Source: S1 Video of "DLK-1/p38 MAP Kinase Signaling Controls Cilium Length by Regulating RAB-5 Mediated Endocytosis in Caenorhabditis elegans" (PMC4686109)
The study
The authors ask how the length of sensory cilia is controlled in C. elegans. Cilia sit at the ends of the dendrites of certain sensory neurons. Using mutants and fluorescently tagged proteins, they test whether a MAP kinase pathway that includes the kinase DLK-1 plays a part.

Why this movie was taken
It is part of the basic description of where DLK-1 is found in a ciliated neuron. A wild type animal expresses DLK-1 fused to GFP from the gpa-4 promoter, which is specific to the ASI pair of sensory neurons. There is one greyscale panel; brightness reports DLK-1::GFP. The view shows the end of an ASI dendrite, with anterior to the right. Spinning disc microscope, 100x objective, 300 ms exposure, 150 frames, played at 7 frames per second. The real interval between frames is not stated, and there is no printed clock or scale bar.

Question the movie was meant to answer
How is DLK-1::GFP distributed in the end part of the dendrite, and does this distribution change or stay the same over time?

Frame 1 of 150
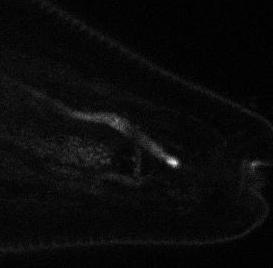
The ASI neuron extends a dendrite to the worm's nose, where it ends in a single sensory cilium that is exposed to the environment through the amphid pore. In C. elegans, intraflagellar transport (IFT) builds and maintains this microtubule-based cilium, with kinesins carrying cargo toward the tip and dynein returning it. Material enters through the transition zone at the base, and membrane is delivered and retrieved in the periciliary region just behind it. DLK-1 is a MAP kinase kinase kinase, so where it sits limits where it could act on cilium length. The movie asks where that is and whether the pool stays put.

At this moment DLK-1::GFP fills the distal dendrite unevenly: it is moderately abundant through the bent, wider stretch, weaker just beyond, and most concentrated in a compact spot at the anterior end of the labelled process. The spot stops well short of the nose, with no clear signal ahead of it, so it probably marks the ciliary base, with little DLK-1 in the cilium itself. Without a ciliary marker this remains an inference: a cilium out of focus, or a spot inside the cilium, cannot be excluded. The faint body outline and mouth are probably autofluorescence. One frame cannot distinguish anchored protein from a pool in constant exchange.

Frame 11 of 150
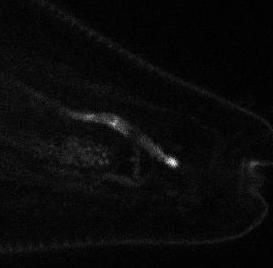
The ASI dendrite keeps its main DLK-1::GFP pool at the distal end: the bright spot holds its place and stays the most intense part of the process, with no clear signal ahead of it. Persistence over a few frames fits retention at the presumed ciliary base, but balanced arrival and departure would look the same.

Behind it, the neuron moves DLK-1 toward the cilium. From about frame 5 one DLK-1 particle enters the proximal part of the wide stretch, and a second, ahead of it, travels from the middle of that stretch into the bend by frame 11. Both advance steadily, at a pace that would cover the wide stretch in about ten frames, and neither turns back. Diffusing protein would spread rather than stay compact and keep one direction, so DLK-1 is probably riding on vesicles or other carriers. In other chemosensory neurons of this worm, dendritic microtubules point their minus ends toward the cilium, so such transport is attributed to cytoplasmic dynein-1 (PMC11970479). A fixed DLK-1 focus also sits at the bend, and it looks brightest as the leading particle arrives there.

Neither particle has crossed the weaker zone beyond the bend, which may be a thinner process or slightly out of focus.

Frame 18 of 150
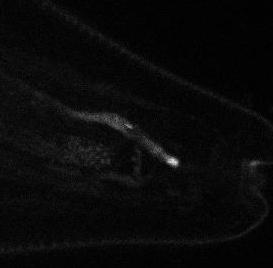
The ASI dendrite now sends both DLK-1 particles past the bend, in the same direction. The leading one leaves the bend by frame 14 and fades as it crosses the weaker zone, where it can still be followed faintly at an undiminished pace until about frame 18. The trailing one, which entered through the proximal part of the wide stretch, reaches the bend around frame 14 and runs on as a bright, compact DLK-1::GFP punctum along one edge of the process. It slows briefly around frame 17 and reaches the border of the weaker zone by frame 18.

Freely diffusing protein would not stay so concentrated over this distance, so some DLK-1 is probably bound to a vesicle or other carrier. Two particles moving distally with no visible return fit dynein hauling cargo toward the ciliary base, although no motor is labelled here. The stretched shape of the punctum in some frames may be movement during the exposure.

Most DLK-1 in the wide stretch remains diffuse, and the terminal pool stays bright and in place. Neither particle has yet reached it, so delivery there is not shown.

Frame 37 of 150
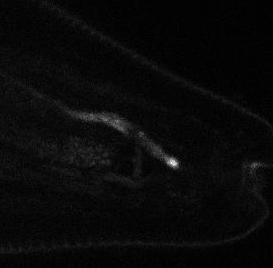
The ASI dendrite's two DLK-1 particles now part ways: one stops and the other runs on. The trailing DLK-1::GFP punctum enters the weaker zone by frame 20 and stops there for about 14 frames (at least 4 s) as a small, dimmer spot. It then makes a short step toward the terminal pool at frames 35 and 36, by more than the small shift of the head, and by frame 37 has begun to slip back. Stopping in this way fits a carrier that detaches, tethers or meets an obstacle. In other ciliated neurons of this worm, vesicles carrying IFT proteins also stop near the ciliary base (PMC11970479).

The leading particle reappears beyond the weaker zone at frames 19 to 21, moving toward the terminal pool at its earlier pace until it is lost against the pool's bright edge. Delivery is likely but not seen to completion. The pool itself stays fixed and shows no clear step in brightness.

A DLK-1 focus at the bend keeps its place, probably a docked carrier or local cluster. From about frame 33 a new particle sets off through the wide stretch behind it, so DLK-1 cargo keeps arriving from the proximal dendrite.

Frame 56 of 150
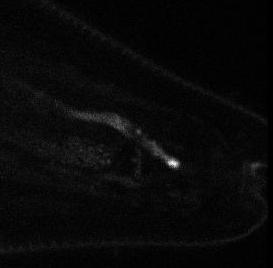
The ASI dendrite carries a new DLK-1 particle past the parked one and up to the presumed ciliary base. The particle that set off through the wide stretch reaches the bend as a bright DLK-1::GFP punctum on the edge opposite the fixed focus around frames 40 to 42. It crosses the weaker zone, meets the parked punctum around frame 46, and a compact signal continues to the edge of the terminal pool by about frame 52. The run takes roughly 20 frames (at least 6 s) with no reversal. This is the clearest delivery so far, although entry into the pool is hidden by its brightness, and the moving and parked particles could have swapped places where they overlap.

The parked punctum drops back slightly by frame 40 and then holds its site through frame 56, so its earlier forward step was not sustained; a tethered carrier would behave this way. From frame 49 a further DLK-1 patch sits ahead of it, partway to the pool, nearly still. It may be a second carrier that stopped, or part of the one that passed.

The terminal pool keeps its place and dominance without a clear jump in brightness, so one particle brings little compared with what is held there. The slight dimming of the wide stretch probably reflects bleaching or focus, since the body outline fades too.

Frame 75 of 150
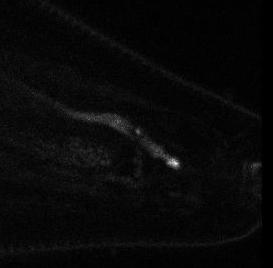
The ASI dendrite keeps its DLK-1 particle parked throughout this interval: the DLK-1::GFP punctum in the weaker zone stays compact and in the same place relative to the bend and the terminal pool. With 300 ms exposures, its hold since about frame 40 lasts at least 10 s. Directed dendritic vesicles in other ciliated neurons of this worm average 1.7 to 2 micrometres per second (PMC11970479), so this carrier is not being steadily hauled. It is probably docked to membrane or cytoskeleton, although a fixed local cluster of DLK-1 would look the same.

Ahead of it, the faint patch that had stopped partway to the pool creeps distally until about frame 60, then seems to move faster toward the pool and is lost close to it by frame 62. If this is one carrier, it fits a stop followed by renewed transport, but its signal is weak. No new particle can be followed through the wide stretch, so traffic comes in bouts rather than as a steady stream.

The terminal pool stays put but becomes about a tenth less intense and more drawn out toward the dendrite. A focus change or bleaching could explain this. DLK-1's overall distribution is therefore stable.

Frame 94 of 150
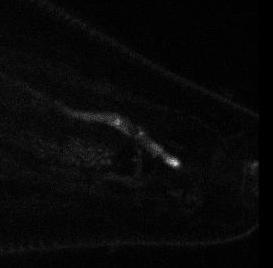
The ASI dendrite resumes DLK-1 transport after a quiet spell. From about frame 85 one DLK-1::GFP particle runs through the wide stretch, lies just beyond the fixed focus at the bend at frame 88, and reaches the weaker zone by frame 90. A second follows, visible behind the bend at frame 91 and at the bend at frame 94, where it overlaps the fixed focus and makes it look brightest. Both move only distally and at much the same pace as the earlier runs, as expected of dynein-driven carriers.

The parked punctum in the weaker zone holds its site through frame 89, then from frame 90 sits slightly closer to the terminal pool, just as the first particle reaches it. The pool and the bend keep their places, so head movement does not explain the step. The arriving carrier may have displaced the parked one or taken its place, or a motor may have pulled it briefly; the two cannot be told apart where they overlap.

The focus at the bend stays at one site throughout, probably a docked carrier or local cluster. The terminal pool remains dominant and in place, dimmest around frame 80 and then slowly recovering, which is more like a focus change than bleaching.

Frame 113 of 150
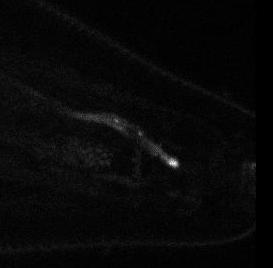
The ASI dendrite delivers DLK-1 particles to the edge of its terminal pool. One DLK-1::GFP focus leaves the weaker zone around frame 96, passes midway to the pool at frame 98, lies close behind it at frame 100, and abuts it by frames 103 to 105. It is probably the first of the two carriers from the wide stretch, unless that one stopped and freed the parked particle. The second passes the bend at frame 94 and the parked punctum around frame 98, lies midway along the terminal segment at frame 103, and fades close to the pool by about frame 106. This second run, from the start of the wide stretch, takes about 20 frames (at least 6 s) without slowing in the weaker zone, so that zone is no barrier to transport.

The terminal pool gradually brightens by about 8% between the early and late parts of this interval, while the wide stretch behind it does not. Arriving DLK-1 could contribute, but the rise began before these arrivals and a focus change could also cause it.

The parked punctum keeps the position it reached around frame 90 for over 20 frames, at least 6 s, so its small step was sustained. The focus at the bend also holds its place. Docked and moving carriers therefore share the same short stretch of dendrite.

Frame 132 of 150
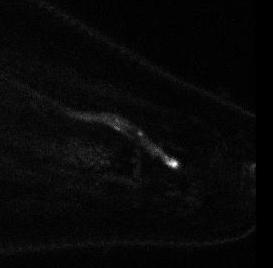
The ASI dendrite sends another DLK-1 particle to its ciliary end. A DLK-1::GFP focus passes the bend around frames 117 and 118, faintly crosses the weaker zone past the parked punctum, stands out midway to the terminal pool at frame 123, and reaches the pool's edge by about frame 130. Its final approach is slower than its run through the weaker zone. Behind it, a further particle travels through the wide stretch from about frame 125 and by frame 132 lies at the bend, on the edge opposite the fixed focus. Again the visible traffic is all toward the cilium, with no particle seen returning.

The punctum in the weaker zone stays docked at the site it has held since about frame 90, now for about 40 frames, or at least 12 s. The focus at the bend dims but keeps its position. Since other carriers pass both sites, these two are probably held there by membrane or cytoskeleton rather than stopped by a general block in transport.

The terminal pool keeps its place and is now at its brightest relative to the dimming dendrite behind it. Delivery with retention would produce this, but so would a small focus change at the tip.

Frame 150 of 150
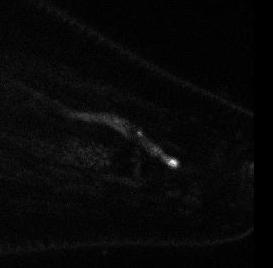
The ASI dendrite ends the movie with the DLK-1 arrangement it began with: a dominant terminal pool, a weaker diffuse pool behind it, and docked particles between. The moving particle that reached the bend fades soon after frame 132, and no further run can be followed to the pool, so this is another quiet spell. The DLK-1::GFP punctum in the weaker zone keeps its site, now for nearly 60 frames (at least 17 s), which strengthens the case for docking. The focus at the bend is faint at first, clear again around frames 141 to 147 and faint at the end, always at the same place, so it is probably a fixed cluster or docked carrier whose brightness varies.

Freely diffusing protein should even out over such short distances within seconds, so the lasting weak zone probably reflects a thinner process or focus; earlier particles crossed it freely. The terminal pool is harder to explain by volume, since it is over three times brighter than the wide stretch yet no broader, so DLK-1 is probably bound or trapped at the presumed ciliary base after delivery there. No signal moves ahead of it, but unresolved exchange, or weak entry into the cilium, remains possible without bleaching-recovery data or a ciliary marker.

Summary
The ASI neuron assembles its sensory cilium at the end of a long dendrite, so proteins that control the cilium can act in the dendrite, at the ciliary base or in the cilium. Times are minimum estimates, because only the 300 ms exposure is known.

From frame 1 to frame 150 (at least 45 s), the neuron keeps its brightest DLK-1::GFP in a compact terminal pool, probably at the ciliary base, with a weaker diffuse pool in the wide dendrite behind it. Against this steady pattern, about seven DLK-1 particles move through the wide stretch, all toward the cilium and none seen returning. They come in bouts: two in frames 5 to 21, one in frames 33 to 52, two in frames 85 to 106, and two in frames 113 to 134. Five runs cross the weak zone and end at or just short of the terminal pool. One particle of the first pair instead stops in the weak zone at frame 20 (about 6 s), and a punctum stays there to the end, stepping slightly forward around frame 90 (about 27 s). Another focus stays fixed at the bend. DLK-1 is therefore probably hauled to the ciliary base on carriers, some of which dock on the way, while most is diffuse or retained.

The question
DLK-1::GFP concentrates at the end of the labelled process, with moderate diffuse signal in the wide distal dendrite, a weak zone between, and a few puncta. This overall distribution stays the same, as frames 1, 75 and 150 show. Within it DLK-1 moves: particles travel distally (frames 14 to 20, 38 to 51, 94 to 106) past parked ones (frames 75 and 113).

The movie answers clearly for the steady pattern and for one-way particle movement in the dendrite, but only partly for exact location and for what happens in the pool. Entry into the pool is hidden by its brightness, its small changes in intensity may be focus, no marker identifies the ciliary base, and dim protein inside the cilium could be missed. This is one animal over a short period.

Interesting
1. DLK-1 particles move only toward the cilium, covering the route from the wide stretch to the pool in about 20 frames. If the gap between pool and nose is about one cilium long (8 micrometres), they move at up to about 1.7 micrometres per second, close to the 1.7 to 2 reported for vesicles carrying IFT proteins in dendrites of other ciliated neurons, where dynein-1 is the expected motor (PMC11970479). Confidence is high for direction, moderate for directed transport, low for the speed and motor. Test: two-colour imaging with IFT and RAB-5 markers, and kymographs in dynein mutants.

2. The terminal pool outshines the wider dendrite and keeps its brightness while the dendrite behind it dims by about a third. This suggests binding or trapping, perhaps with supply from the particles; focus could contribute. In other work, disrupting IFT makes DLK-1 accumulate in defective cilia (PMC11917482), so clearance through the cilium may also matter. Confidence is moderate to high for enrichment, low for the mechanism. Test: co-express a soluble red protein to correct for volume, then bleach the pool and measure recovery.

3. A punctum stays parked in the weak zone while others pass. The zone is probably a narrowing or focus effect. It could be the transition zone, but IFT particles slow to about 0.4 micrometres per second there (PMC11970479), whereas at least two DLK-1 particles cross without slowing. Confidence in that alternative is low. Test: z-stacks with a transition-zone marker such as MKS-5 and an IFT marker.

